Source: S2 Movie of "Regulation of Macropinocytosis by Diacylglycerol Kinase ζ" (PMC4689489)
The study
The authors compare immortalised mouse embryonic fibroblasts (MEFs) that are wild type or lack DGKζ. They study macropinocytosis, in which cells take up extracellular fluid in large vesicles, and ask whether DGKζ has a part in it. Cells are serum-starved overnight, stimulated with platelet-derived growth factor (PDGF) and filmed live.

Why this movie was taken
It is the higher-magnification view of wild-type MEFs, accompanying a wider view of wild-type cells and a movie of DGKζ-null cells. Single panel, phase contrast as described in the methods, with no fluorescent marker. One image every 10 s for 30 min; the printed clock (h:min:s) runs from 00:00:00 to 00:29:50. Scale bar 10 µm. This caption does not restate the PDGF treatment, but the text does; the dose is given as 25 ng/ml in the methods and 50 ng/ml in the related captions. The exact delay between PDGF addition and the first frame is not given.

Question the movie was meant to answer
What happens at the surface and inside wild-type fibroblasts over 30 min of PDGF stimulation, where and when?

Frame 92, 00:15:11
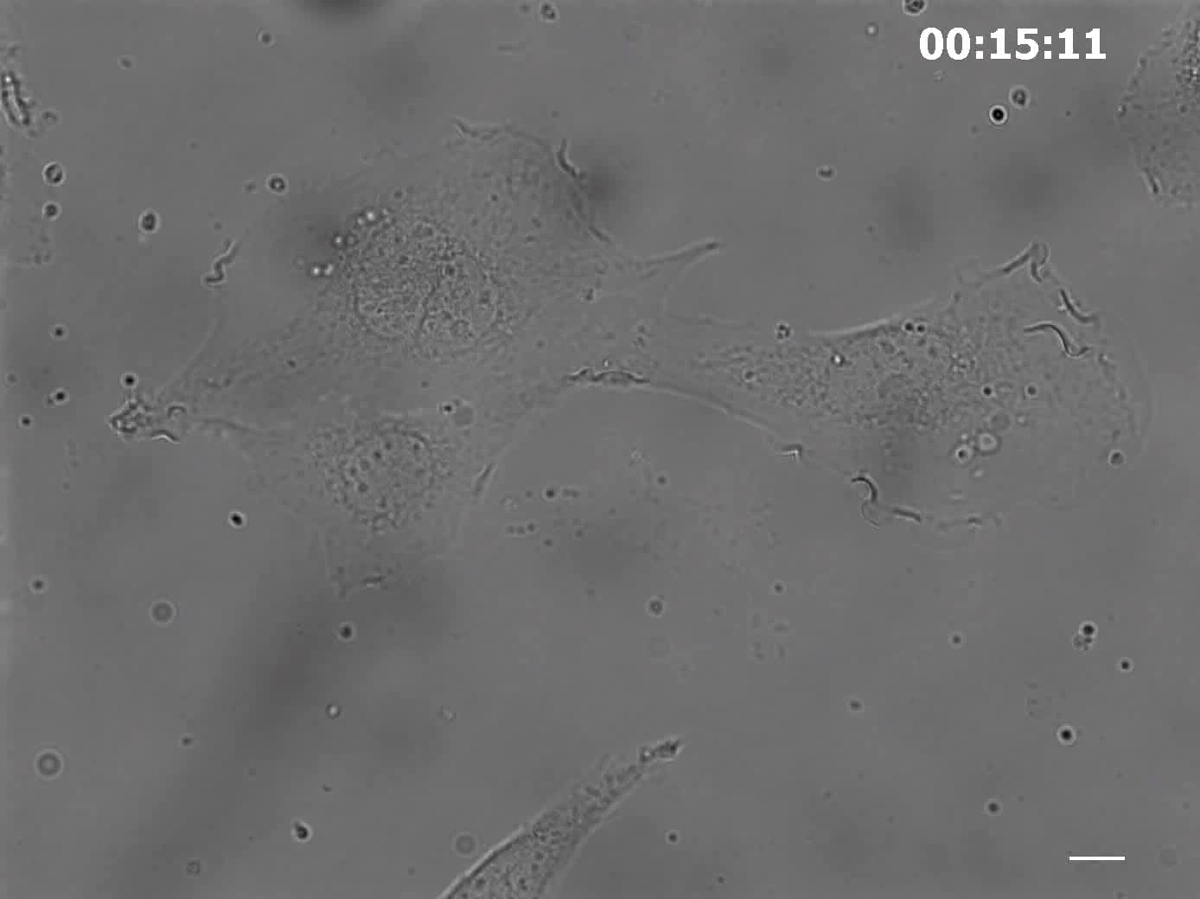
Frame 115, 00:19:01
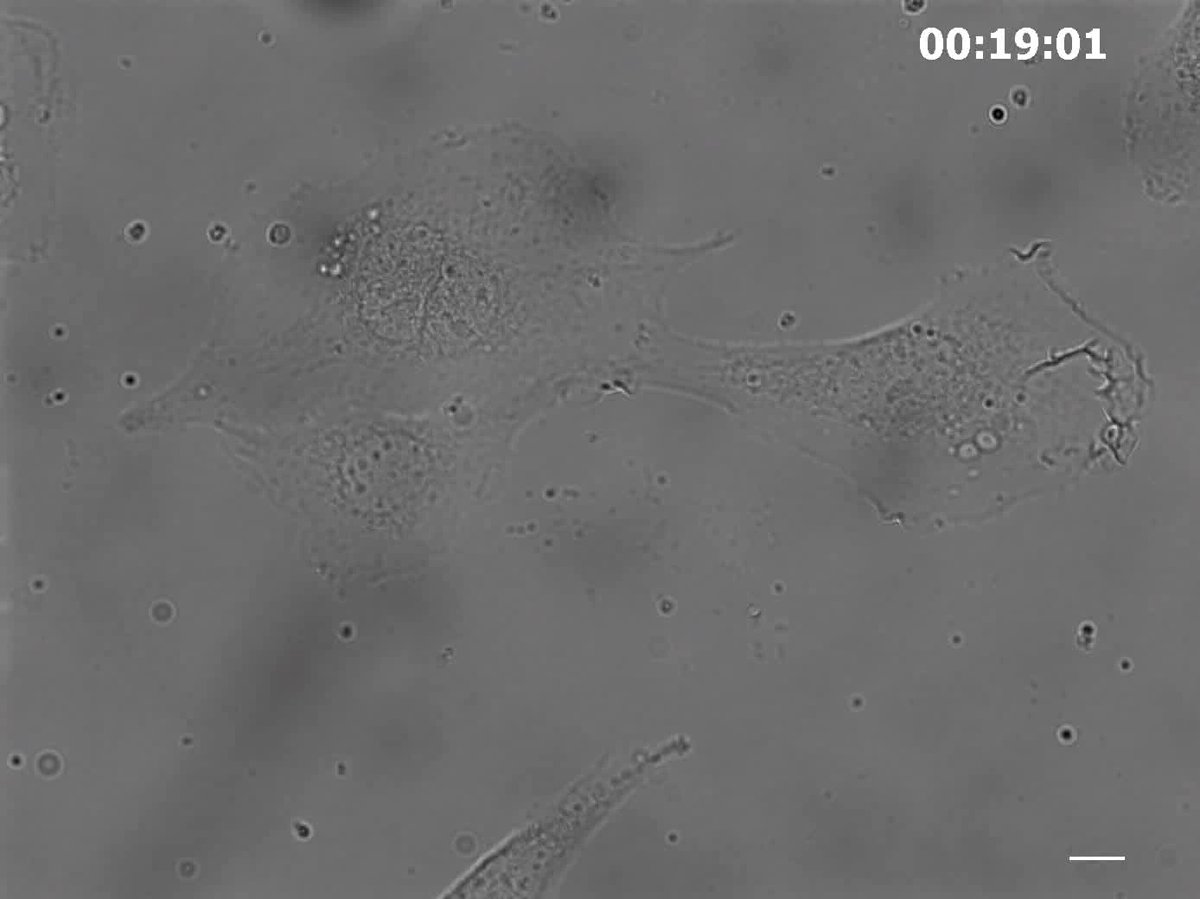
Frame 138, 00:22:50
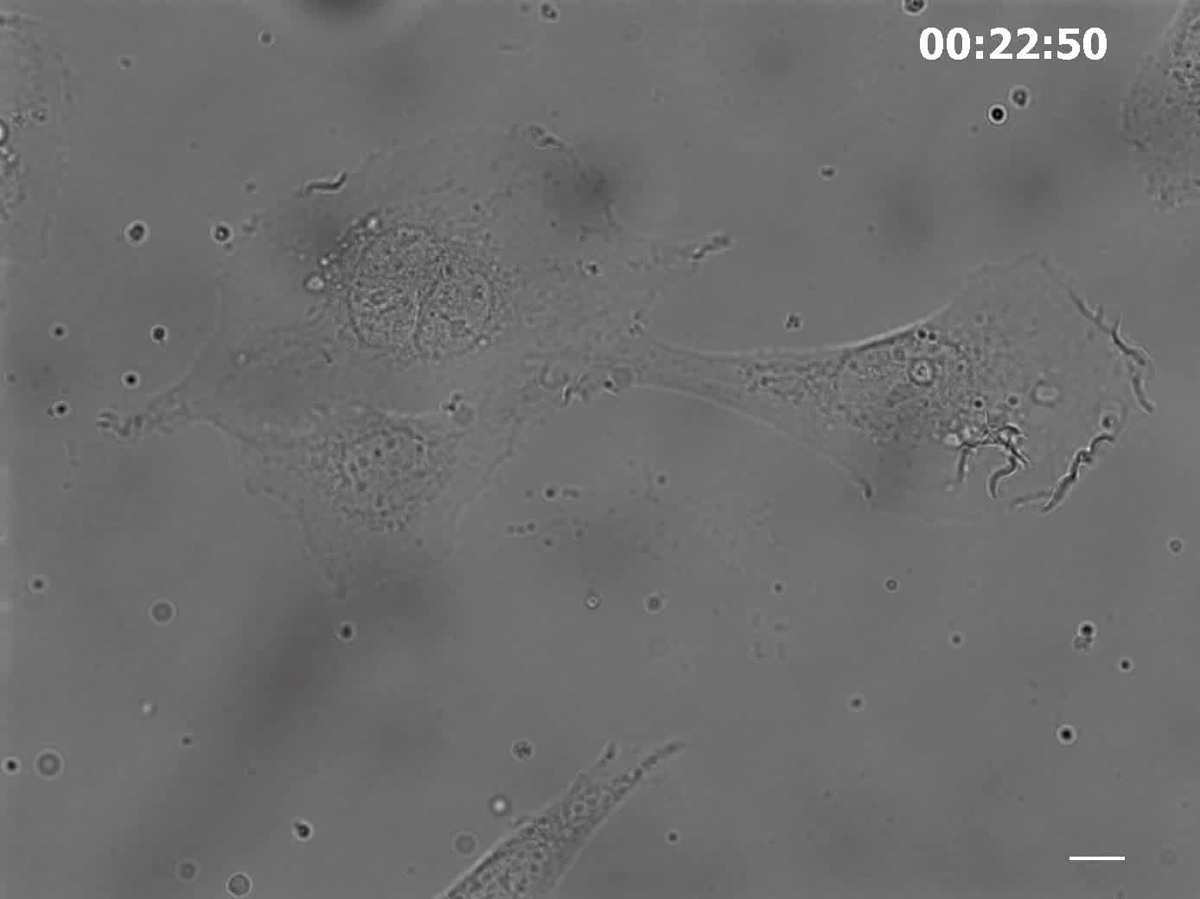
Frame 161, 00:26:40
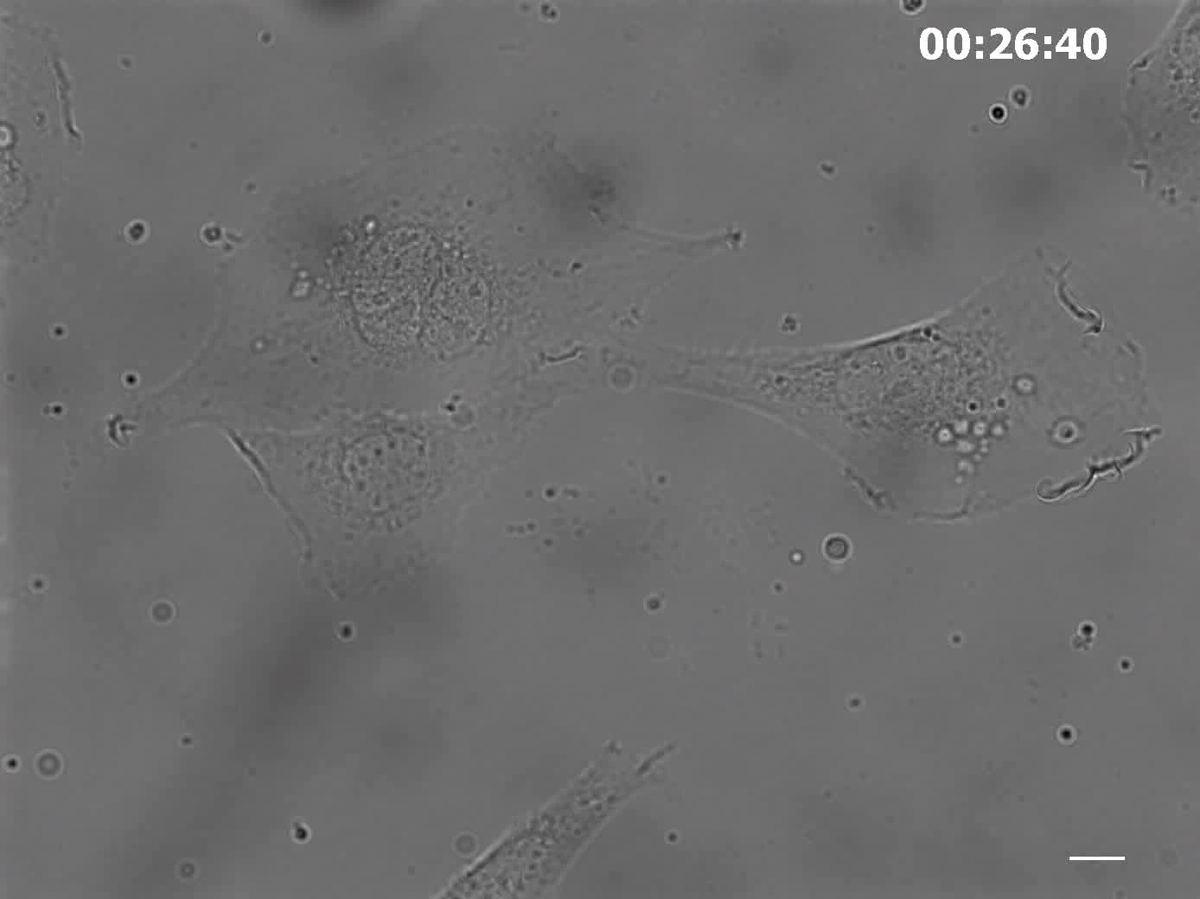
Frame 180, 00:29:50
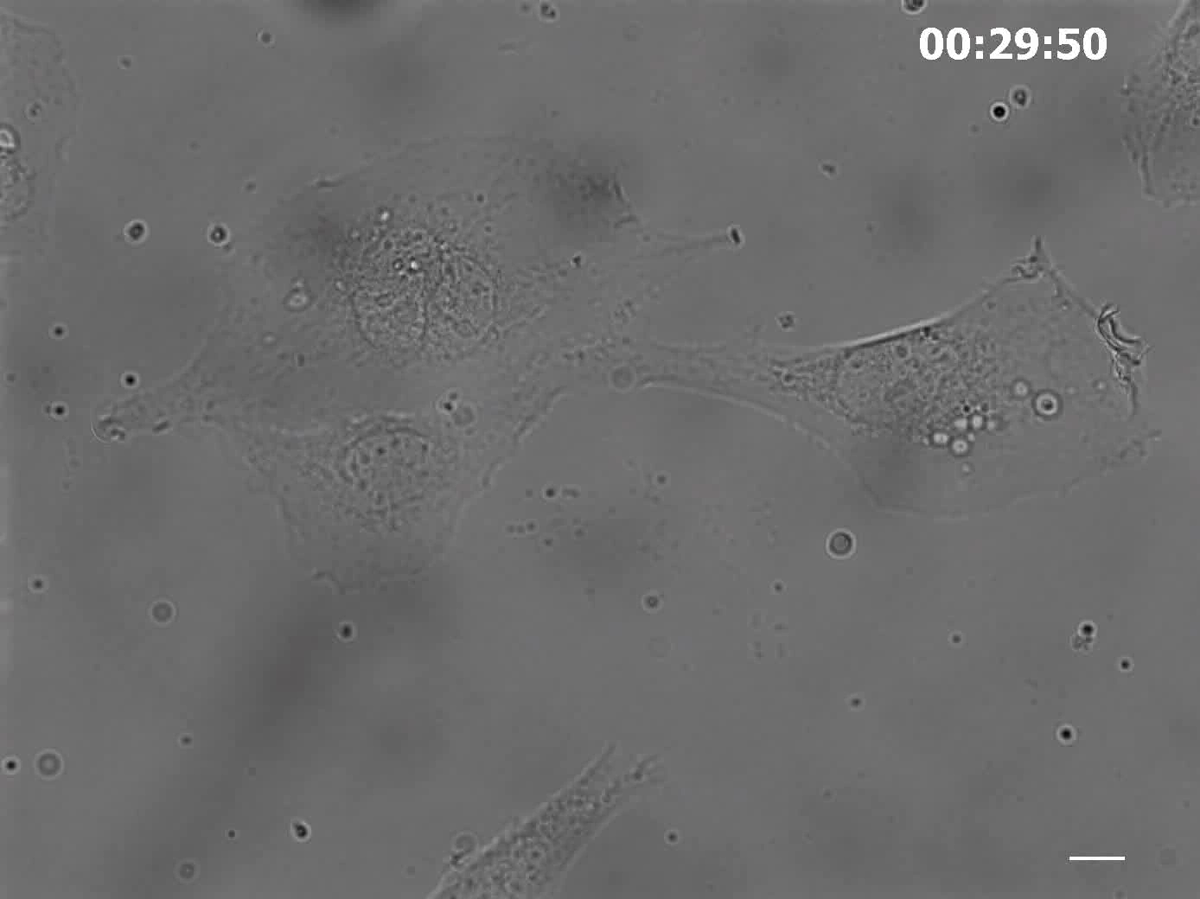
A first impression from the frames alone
Two large vesicles become about seven smaller ones while a ruffle wave passes over them: fission rather than new uptake?. Seen: two bodies about 4 µm wide persist almost unmoved for minutes. Dorsal folds bunch on top of them (about frames 138-144), and when the folds clear, about seven bodies 2-3 µm wide occupy the same place. Inference: if all were spheres, two of 4 µm hold about 67 µm3 and seven of 2.5 µm about 57 µm3, so fission with little new fluid fits as well as fresh sealing. Actin or membrane tension in the overlying wave could divide existing macropinosomes. This would change how uptake is counted, because vesicle number would rise without more drinking.

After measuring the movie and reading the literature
Old drinking vesicles survive; new ones join them
In one growth-factor-stimulated fibroblast, two large fluid-filled vesicles can still be followed after membrane folds sweep over them, and extra vesicles appear beside them where the folds collapse, as newly swallowed fluid would.

Fibroblasts given PDGF raise sheets of membrane on their upper surface; when these collapse they trap fluid in phase-bright vesicles, macropinosomes. The first reader saw two large vesicles before a second ruffle and about seven smaller ones after it, and asked whether the ruffle had cut old vesicles up instead of swallowing more fluid. The decisive test, a two-colour fluid tracer, cannot be run on this movie, and this is one event in one cell.

The before and after pictures are real, and neither drift nor splicing explains them. The link between them fails. Two of two old vesicles can be followed through. The left one stays a separate ring throughout at 3.6-3.9 µm to frame 162. The right one has a fold across it at about frames 132-137, but forward and backward tracks coincide and four search windows give the same path, while 300 of 300 random starts in the ruffled area were lost. A real fusion at frames 175-176, read backwards as a split, shifts the same size measure by about 0.7 µm in one frame, so an even split of the left vesicle should have shown.

Eight additional bodies appear in order as the fold withdraws; seven of eight are first seen 4 µm or more from the nearer old vesicle, and one at 2.6 µm. The first ruffle left the original pair behind in the same way. In the low-magnification wild-type movie, two of two enlarged sites show vesicles where a ruffle closed.

Several measurements do not help this reading. The right vesicle goes from 4.6 to about 4.2 µm across the ruffle and about 3.6 µm by the end, and looks two-lobed at 155-157; a small piece could have left it. Shrinkage, squeezing, focus or overlap would look the same, and no neck or lasting fragment was seen. A second ring estimate scatters down to 2.4 and 2.8 µm for the two vesicles in single frames, and volumes are too noisy to decide anything. The two largest new bodies, tracked backwards, vanish into the fold, so their sealing is inferred.

Fig 1A shows the first pair forming and the final cluster in this same cell, omitting the second ruffle; the authors count only vesicles derived from ruffles. Light-sheet imaging already reports that one ruffle area frequently produces several macropinosomes. Fragmentation is a known maturation step in immune cells, but is not what this movie shows. The finding is ordinary: in this event, a further ruffle most likely added macropinosomes to an existing pair.

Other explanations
(1) Both large bodies divide into about seven (first reader): about 1%. For: count rises, V2 partly hidden. Against: both are still there. (2) V2 loses a minor piece, during cover or later, while most new bodies are new uptake: about 8%. For: V2 goes from 4.6 to 4.2 µm across the ruffle and to about 3.6 µm by the end, with a two-lobed look at 155-157. Against: no neck or lasting separate piece seen; V2's drop across the ruffle is smaller than the one-frame step of the fusion control; shrinkage, squeezing by neighbours, focus and fold overlap predict the same; V2's later decline comes after the new bodies already exist. (3) Old vesicles moving in or coming into focus: about 3%. For: two spots of about 2 µm existed at frame 128 and may be among the small bodies. Against: N1 and N2 emerge at the fold edge.

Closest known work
Nearest opened: PMC8355319 (opened by keyword): 'Frequently, a single ruffle area produced multiple macropinosomes'. Same: several vesicles from one ruffle area. Differs: labelled, 3D; the passage does not describe a ruffle over older macropinosomes. Left as new here: only that two older vesicles persisted through such an event, once, in one cell, which is unsurprising. PMC9630563 (opened by keyword): macropinosomes fragment during maturation in immune cells; not under a ruffle and not what is seen here. PMC9274145 (abstract only): actin in endosome bud fission; a different scale. PMC4689489 (source, opened by keyword): macropinosomes come from ruffles.

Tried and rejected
Drift or splicing: rejected. Blob counting: also hits folds and granules (21 hits at frame 88, 43 at 128) and its size estimate is capped near 2.5 µm, so not used. Volume budget: too noisy. Backward tracks of N1 and N2: run into the fold, no parent identified. First null counted survivors without checking where they ended; repeated with V2's own filter and threshold. V2 tracker hitting its step limit (4 px): repeated with larger windows, path unchanged. S3 not usable at this scale.

